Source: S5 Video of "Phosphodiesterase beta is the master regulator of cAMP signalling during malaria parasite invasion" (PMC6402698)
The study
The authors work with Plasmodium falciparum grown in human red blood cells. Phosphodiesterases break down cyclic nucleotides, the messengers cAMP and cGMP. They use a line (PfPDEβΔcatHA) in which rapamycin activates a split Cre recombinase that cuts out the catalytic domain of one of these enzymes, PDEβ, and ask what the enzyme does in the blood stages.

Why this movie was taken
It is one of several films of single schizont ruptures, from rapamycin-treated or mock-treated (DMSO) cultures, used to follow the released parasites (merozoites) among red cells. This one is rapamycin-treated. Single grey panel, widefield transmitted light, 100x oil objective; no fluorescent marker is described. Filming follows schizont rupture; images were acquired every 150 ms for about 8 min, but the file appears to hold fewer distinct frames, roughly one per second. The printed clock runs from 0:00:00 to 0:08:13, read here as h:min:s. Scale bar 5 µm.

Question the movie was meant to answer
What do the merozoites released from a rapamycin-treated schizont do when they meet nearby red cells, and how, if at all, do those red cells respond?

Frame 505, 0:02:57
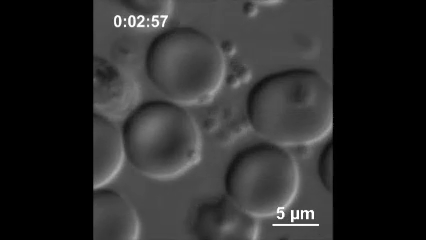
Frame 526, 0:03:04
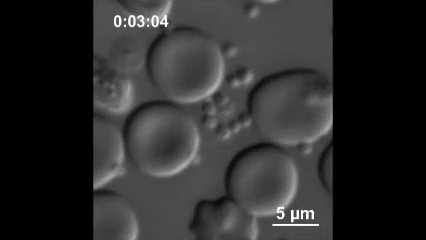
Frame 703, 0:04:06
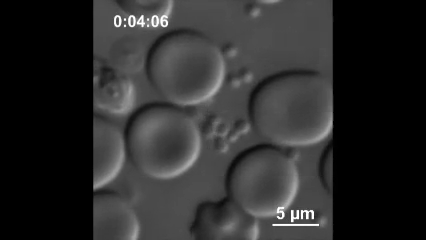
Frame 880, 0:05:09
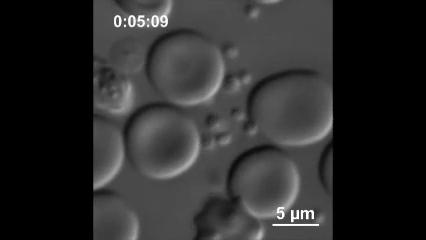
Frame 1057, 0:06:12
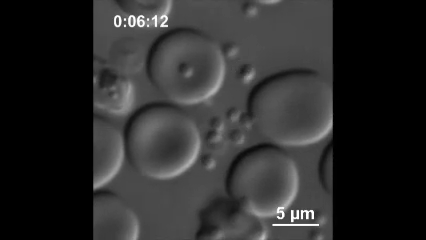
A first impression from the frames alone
A small, faint projection may stay on the upper cell's rim for about five minutes, an attachment that does not let go. Seen: the focus jump at 2:57 reveals a bulge with a dark dot at this rim. A faint small knob then sits at about the same place in most later sampled frames (3:17, 4:14, 4:27, 4:41, 5:09, 5:24, 6:06, 6:49, 7:31, 7:45, 8:13), and it resolves into a distinct body in the other focal plane at 7:00 and 7:07. It looks smaller and fainter than the free merozoites. The notes mention it in isolated moments but do not join them. Inference: this may be one durable contact below or above the rim, which would limit the summary's conclusion that long holds are reversible. It could be a merozoite stalled at a junction, a shed membrane fragment or vesicle, or a parasite on the glass touching the cell by chance.

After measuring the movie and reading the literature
One parasite-sized body stays on red cell's edge
One small body, probably a malaria parasite lying slightly out of focus, stays at one spot on the edge of a red blood cell for more than five minutes with no visible entry, but the film cannot show whether it is attached.

A malaria merozoite that fails to enter a red cell may let go or stay on its surface. The first reader suspected that one faint knob on the upper cell never lets go. I can confirm that the knob stays; I cannot show that it is held. The cell barely moves after f600, and the knob follows a neighbouring cell about as weakly as its own.

The evidence is one knob on one cell in one film. With the cell aligned, a bright excess sits outside the lower rim in 95% of sampled frames from f505 to f1405, against 4-20% at four control angles. Its angle varies by about 0.16 um SD. By eye it is continuous from f487, about 5 min 20 s. A faint earlier bump (about 0:40-1:15) cannot be joined to it, because the signal is near zero in between.

It is most likely a merozoite outside the filmed plane. When focus moves to the rim plane, near f505 and f1195-1219, a dark spot beside the bright lobe deepens two- to four-fold while control angles do not change in step, and in the opposite direction it fades with the rim. A cruder sharpness measure did not show this. A similar knob on the lower-left cell supports the reading: present at f550, gone at f553, when an ordinary merozoite lies beside the spot and leaves. That is one comparison, with a one-second gap. A vesicle is not excluded, and the size difference the reader noted is not established.

I withdraw one control. The merozoite by the upper-right rim also stays still, but it started on the rim and shares its focus, so it may itself be held.

The behaviour is not specific to RAP-treated films: long rim contacts are seen by eye in S6 (RAP), S3 (mock) and probably S4 (mock), 3 of 4 films opened.

The paper counts deformation, echinocytosis and invasion (Fig 4C) and infers a block before tight junction; I found no contact durations in its text passages or in Figs 4, 6, 7 and S4. Prolonged non-invading attachment is known: 43.5% of attached PKAc-deficient merozoites versus 10.2% of controls (PMC6786871), and others that stayed until filming ended under anti-basigin (PMC4344246).

What remains is one unlabelled example that outlasts this film, so 'all long contacts here are reversible' is not demonstrated. Cause and mechanism are untested; z-stacks, a DNA or surface label, a junction marker and gentle flow would decide.

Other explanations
(1) Vesicle or shed membrane fragment, about 18%: for, faint, mainly one lobe; against, two-lobed in the rim plane and the comparison knob; not excluded without a label. (2) Parasite on the glass touching by chance, about 6%: against, it is defined in the rim plane when gap merozoites blur and fades with the rim in the other direction; which direction is glass is inferred. (3) Red-cell spicule or local deformation, about 5%: against, separate two-lobed body at f1216. (4) Compression or optical artefact, about 1%: against, recurrence across separate focus changes. Separately, non-adhesive rest versus true attachment of a merozoite is undecided. Whether it is the earlier pinching body (dark dot, about f127-f388) is also undecided.

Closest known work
Nearest: PMC6786871 (opened): 43.5% of attached PKAc-deficient merozoites kept prolonged attachment without invading versus 10.2% of DMSO controls. Same: prolonged non-invading surface contact in live imaging after disturbing the cAMP/PKA pathway, also in controls. Differs: PKA lost, not hyperactive; counted over many merozoites. PMC4344246 (opened): with anti-basigin, merozoites that failed to invade stayed attached until filming ended. PMC6530879 (opened): PKAc-null merozoites attached with electron-dense contact zones consistent with junctions. PMC11449297 (opened): detachment forces, not duration. Left as new: one unlabelled example in a PDEbeta-disrupted culture.

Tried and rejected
Co-motion with the cell: no power. Continuity before f480: not supported. Gradient sharpness at the knob: rim-dominated and fell at the focus shift; replaced by the dark-dot depth. The upper-right merozoite as a non-adherent control: withdrawn, because it sat on the rim at f121-f241, later still lies close to it, and goes in and out of focus with the rim, so it may itself be held; my 'staying still is not adhesion' argument from it fails. Template persistence in S6/S3: bare rim scores 0.65-0.95 early, so durations are by eye. Lower-left ROI mean: uninformative (79.3 before, 76.6 after). Diagonal size profile: contaminated by the rim.

